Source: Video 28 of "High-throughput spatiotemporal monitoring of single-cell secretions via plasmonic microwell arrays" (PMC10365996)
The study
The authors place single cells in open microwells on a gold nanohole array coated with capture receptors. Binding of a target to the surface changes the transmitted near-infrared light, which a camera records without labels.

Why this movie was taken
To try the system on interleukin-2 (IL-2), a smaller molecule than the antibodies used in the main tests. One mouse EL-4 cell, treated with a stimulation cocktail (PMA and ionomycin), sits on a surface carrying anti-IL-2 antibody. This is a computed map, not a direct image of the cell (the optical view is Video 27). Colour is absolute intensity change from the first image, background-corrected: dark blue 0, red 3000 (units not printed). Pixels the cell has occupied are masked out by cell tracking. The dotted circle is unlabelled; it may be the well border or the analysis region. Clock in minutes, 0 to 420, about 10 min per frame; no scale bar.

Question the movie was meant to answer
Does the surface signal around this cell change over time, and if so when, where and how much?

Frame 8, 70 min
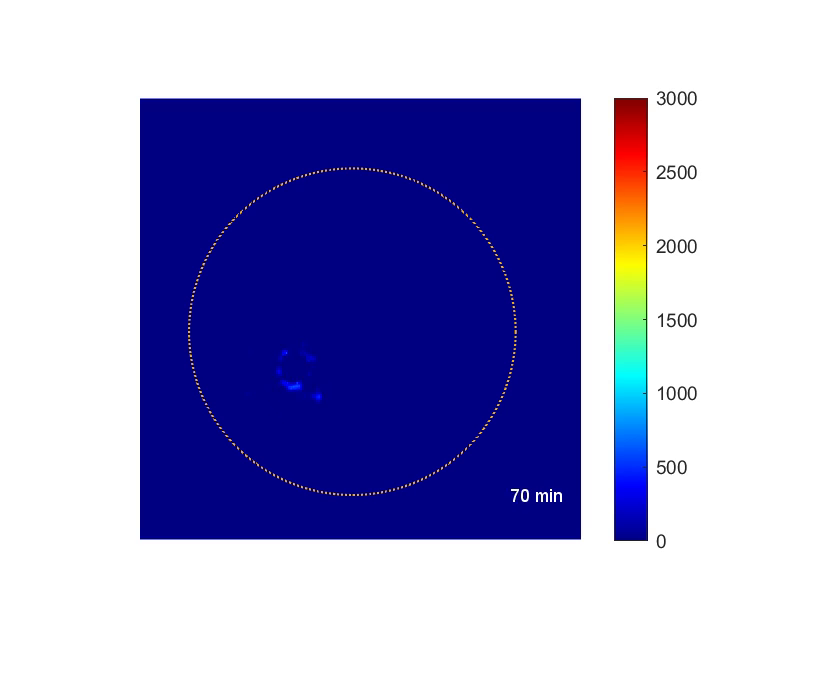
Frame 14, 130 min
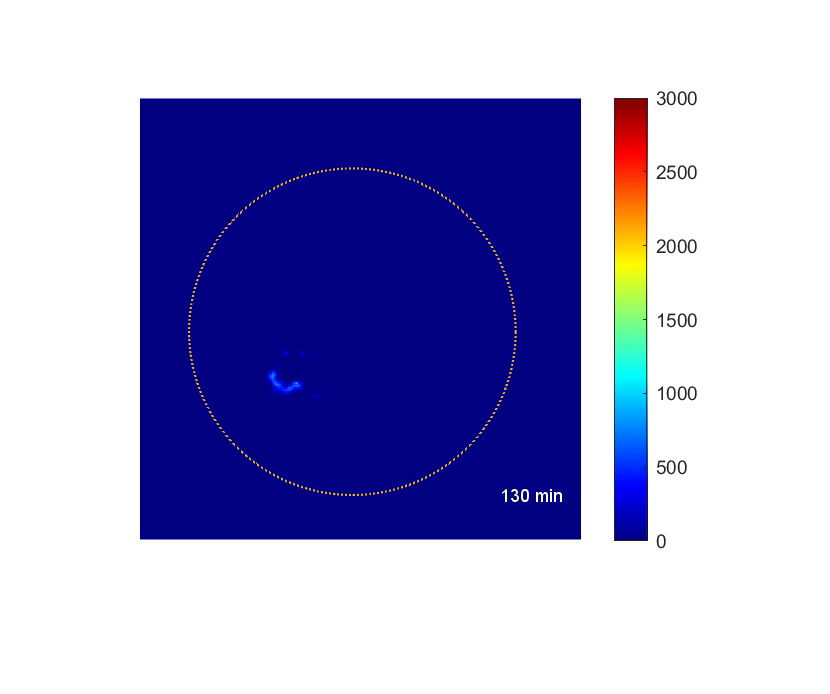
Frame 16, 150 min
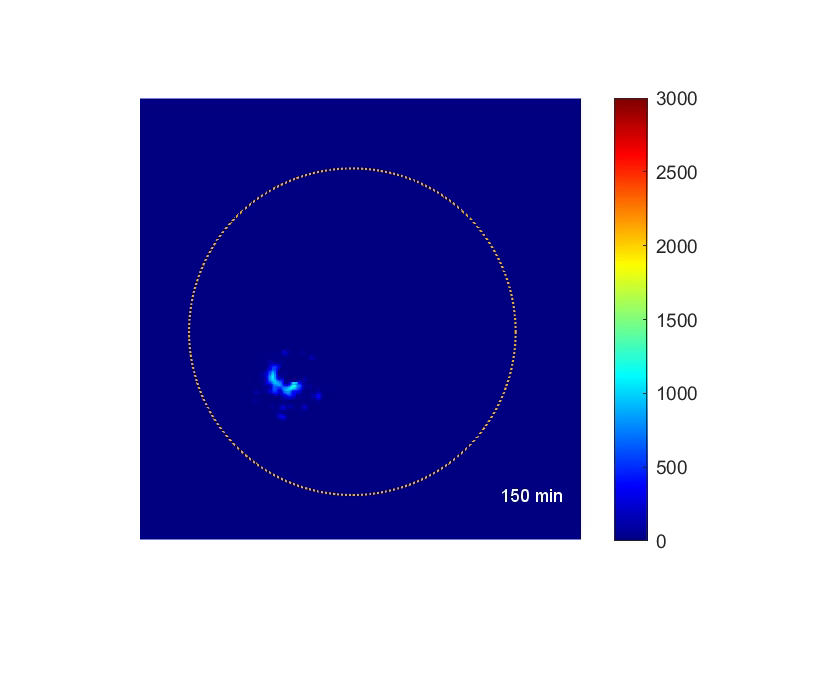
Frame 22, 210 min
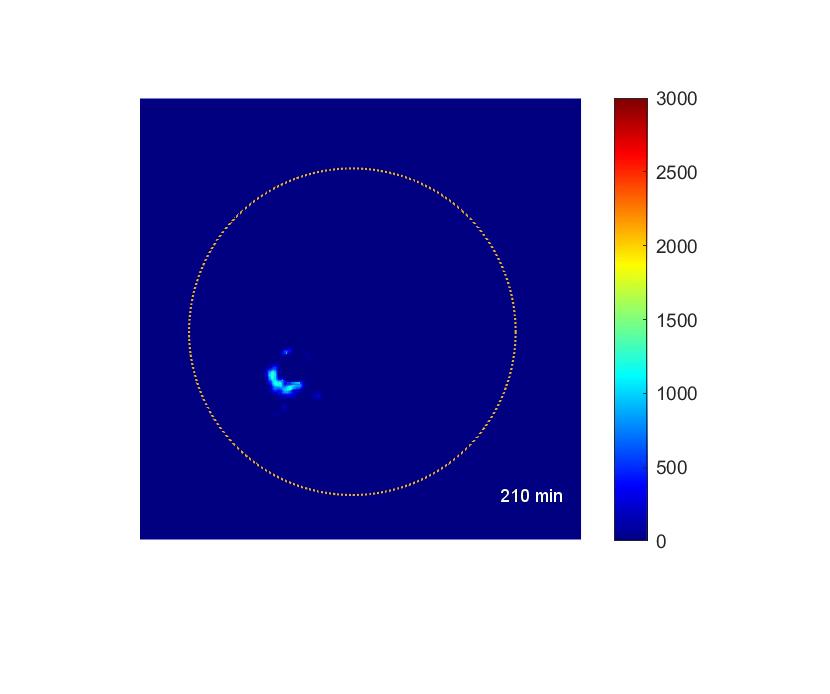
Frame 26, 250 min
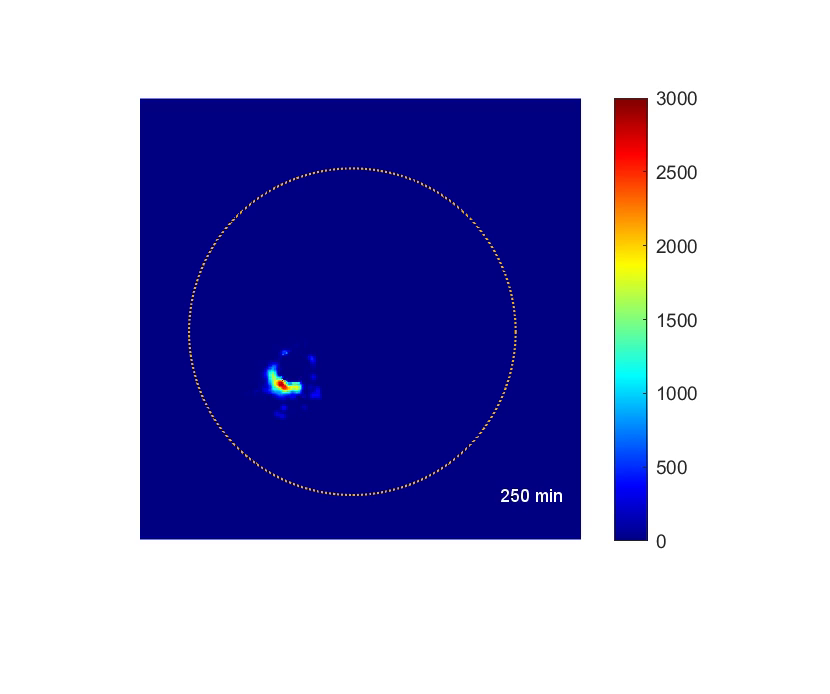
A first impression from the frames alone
The outlying sites already appear at 10 min, then recur in nearly the same places up to 420 min. Seen: at 10 min faint spots lie just beyond the cell below the active flank and on the far side. One far-side site appears again at 100 min and from 380 to 420 min in nearly the same place. The site off one end of the crescent recurs at 70, 100, 150, 210, 250, 310 and 400 min, and another beyond the flank at 60-100, 250, 400 and 420 min. Established: Il2 must be transcribed and the protein made, so a 10 min spot should not be new IL-2. Inference: much of the late lobed 'halo' may be the same sites becoming stronger, not a new diffusing front. Together the sites form a broken, roughly concentric outer arc, as expected if diffraction fringes around the cell change phase and the absolute map shows only the size of the change. Fixed defects in the antibody or nanohole surface are the alternative. This is stronger than the notes' remark that spots recur, because it ties the late halo to a pattern present before secretion is plausible.

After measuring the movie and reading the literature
Recurring spots beside a stimulated cell, cause unresolved
Faint spots around this one cell do return in the same places, but mostly from 70 min rather than 10 min, and the movie's 10 min is about 7 h 50 min after the start, so they do not show a pattern older than possible secretion; they look like the ragged edge of a one-sided darkening seen through a fluctuating noise cut-off.

The movie maps surface change around one stimulated EL-4 cell. The first reader saw outlying spots at 10 min that returned to the end, and, since IL-2 cannot be made in 10 min, proposed optical fringes or fixed defects.

The test that would settle why the spots recur cannot be run here: there is no raw 16-bit data, bead, second wavelength or receptor-free stimulated cell. My own first answer, noise in the shared first image, came out badly. Any shared frame gives similar early-late agreement (0.51-0.66), frame-1 noise alone barely matches the late map (0.02-0.14), and changing the reference leaves the match intact (0.43 against 0.38). I withdraw it as the main cause.

The timing premise fails. Extended Data Fig. 4c labels the same 7 h span 7:40 to 14:40, with a blank first map, within 15 h of monitoring after stimulation. Movie 10 min is therefore about 7 h 50 min, inferred from that match. Secretion is plausible throughout.

Recurrence is real in this one map. The crescent-end site is on in 30 of 42 frames from 70 min, the flank site in 21 from 100 min, the far-rim site in 6. At 10 min only one of six named sites passes 70 units, at 95 of 3000, and none do at 20-60 min. Overlap of the first two maps with the late map is not above chance (p = 0.09). Spots also switch on with whole-crescent brightening (r = 0.72). Of three other maps, one, a hybridoma, shows similar recurring spots.

The matching optical movie gives back the sign. The active side darkens smoothly to zero by about 40 px, and 84-100% of outer map pixels darken from frame 16. Fringes should alternate, as they do at the well rim in the same analysis; near the cell they do not. Darkening is the direction expected of binding.

I therefore read the late halo, in this cell, as the ragged edge of a growing one-signed lobe crossing a fluctuating floor. What sets the positions is open. Fixed patches are neither shown nor excluded: independent increments of the outer pattern do not correlate (-0.07 to 0.02, 4 of 4 splits), but even a 50% patch variation would give only 0.12, and the inner crescent gives 0.05-0.28. The crescent-end site does darken early by 2.9 SD, though a speck lies 8 px away and noise in this compressed movie persists between frames. The far-rim site shows no clear optical change, which counts against its being real.

The islands are visible in the paper's figure, without comment. A later paper from the same kind of sensor keeps the sign, blurs more and trims far pixels. What remains is a count of recurrences in one cell, without a cause.

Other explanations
(1) Noise in the shared first image as the main cause (about 12%). FOR: same-reference fine patterns correlate at 0.66 near the cell and 0.62 on blank surface, 0.04-0.08 with separate references. AGAINST: a check above; any shared frame gives 0.51-0.66, so that result is generic and says nothing specific about these sites. (2) Fixed surface patches that bind or respond more (about 15%). FOR: crescent-end site darkens 2.9 SD between frames 2-6 and 7-12; flank site reaches 4.2 SD late. AGAINST: independent increments of the outer pattern correlate at -0.07 to 0.02 in 4 of 4 splits, and the static texture at 0.05. Power is weak: a patch variation of 50% would give only 0.12, of 100% 0.22. The inner crescent gives 0.05 to 0.28, which leans towards patches. (3) Changing diffraction fringes (about 5%). AGAINST: one sign, monotonic profile, sites at 36-48 map px without one radius; alternation is seen at the well rim (-8.5 at 116 px, +10.3 at 124 px). Very weak fringes are not excluded. (4) Speck near the crescent-end site: 8 px away after registration, untested for that one site. (5) Stage drift: shifts at most 0.06 px.

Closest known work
PMC10365996 (source, opened): shows the islands in Extended Data Fig. 4c and gives the absolute difference and 3-sigma floor; does not discuss recurrence. PMC12021086 (opened), nearest separate paper: also nanohole-array single-cell secretion maps relative to frame 1; differs in keeping the sign, blurring harder (sigma 3) against the 'granule-like optical pattern' of the sensor and trimming far pixels as edge artefacts or scattered noise. PMC12697793 (opened): IL-6 from single Jurkat cells, first secretion at two or three hours, varied locations, irregular profiles on sparse or non-uniform arrays; other analyte and sensor. PMC4289309 (not opened; abstract opening only). Left as new: only the count of recurrences at fixed sites in this one cell, with no established cause.

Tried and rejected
Shared-first-image noise was my first conclusion and is withdrawn as the main cause. The a check match has its own limit: map and optical difference share the late frames, so it shows frame 1 matters little but not that each island is signal. Split-half agreement of 0.95 near the cell is useless as support because blank surface gives 0.96: noise in the compressed 8-bit movie persists over frames, which also weakens the SD values quoted. Non-secreting well: 0.60 same reference, -0.09 separate, now read as generic. First registration hit its limit and was redone (r 0.87-0.95). A circle fit and a sign count (2-59% dark) were spoiled by the dotted ring and clock text; the sign count was redone within 45 px. Literature searches for the reference effect found nothing by title or abstract.

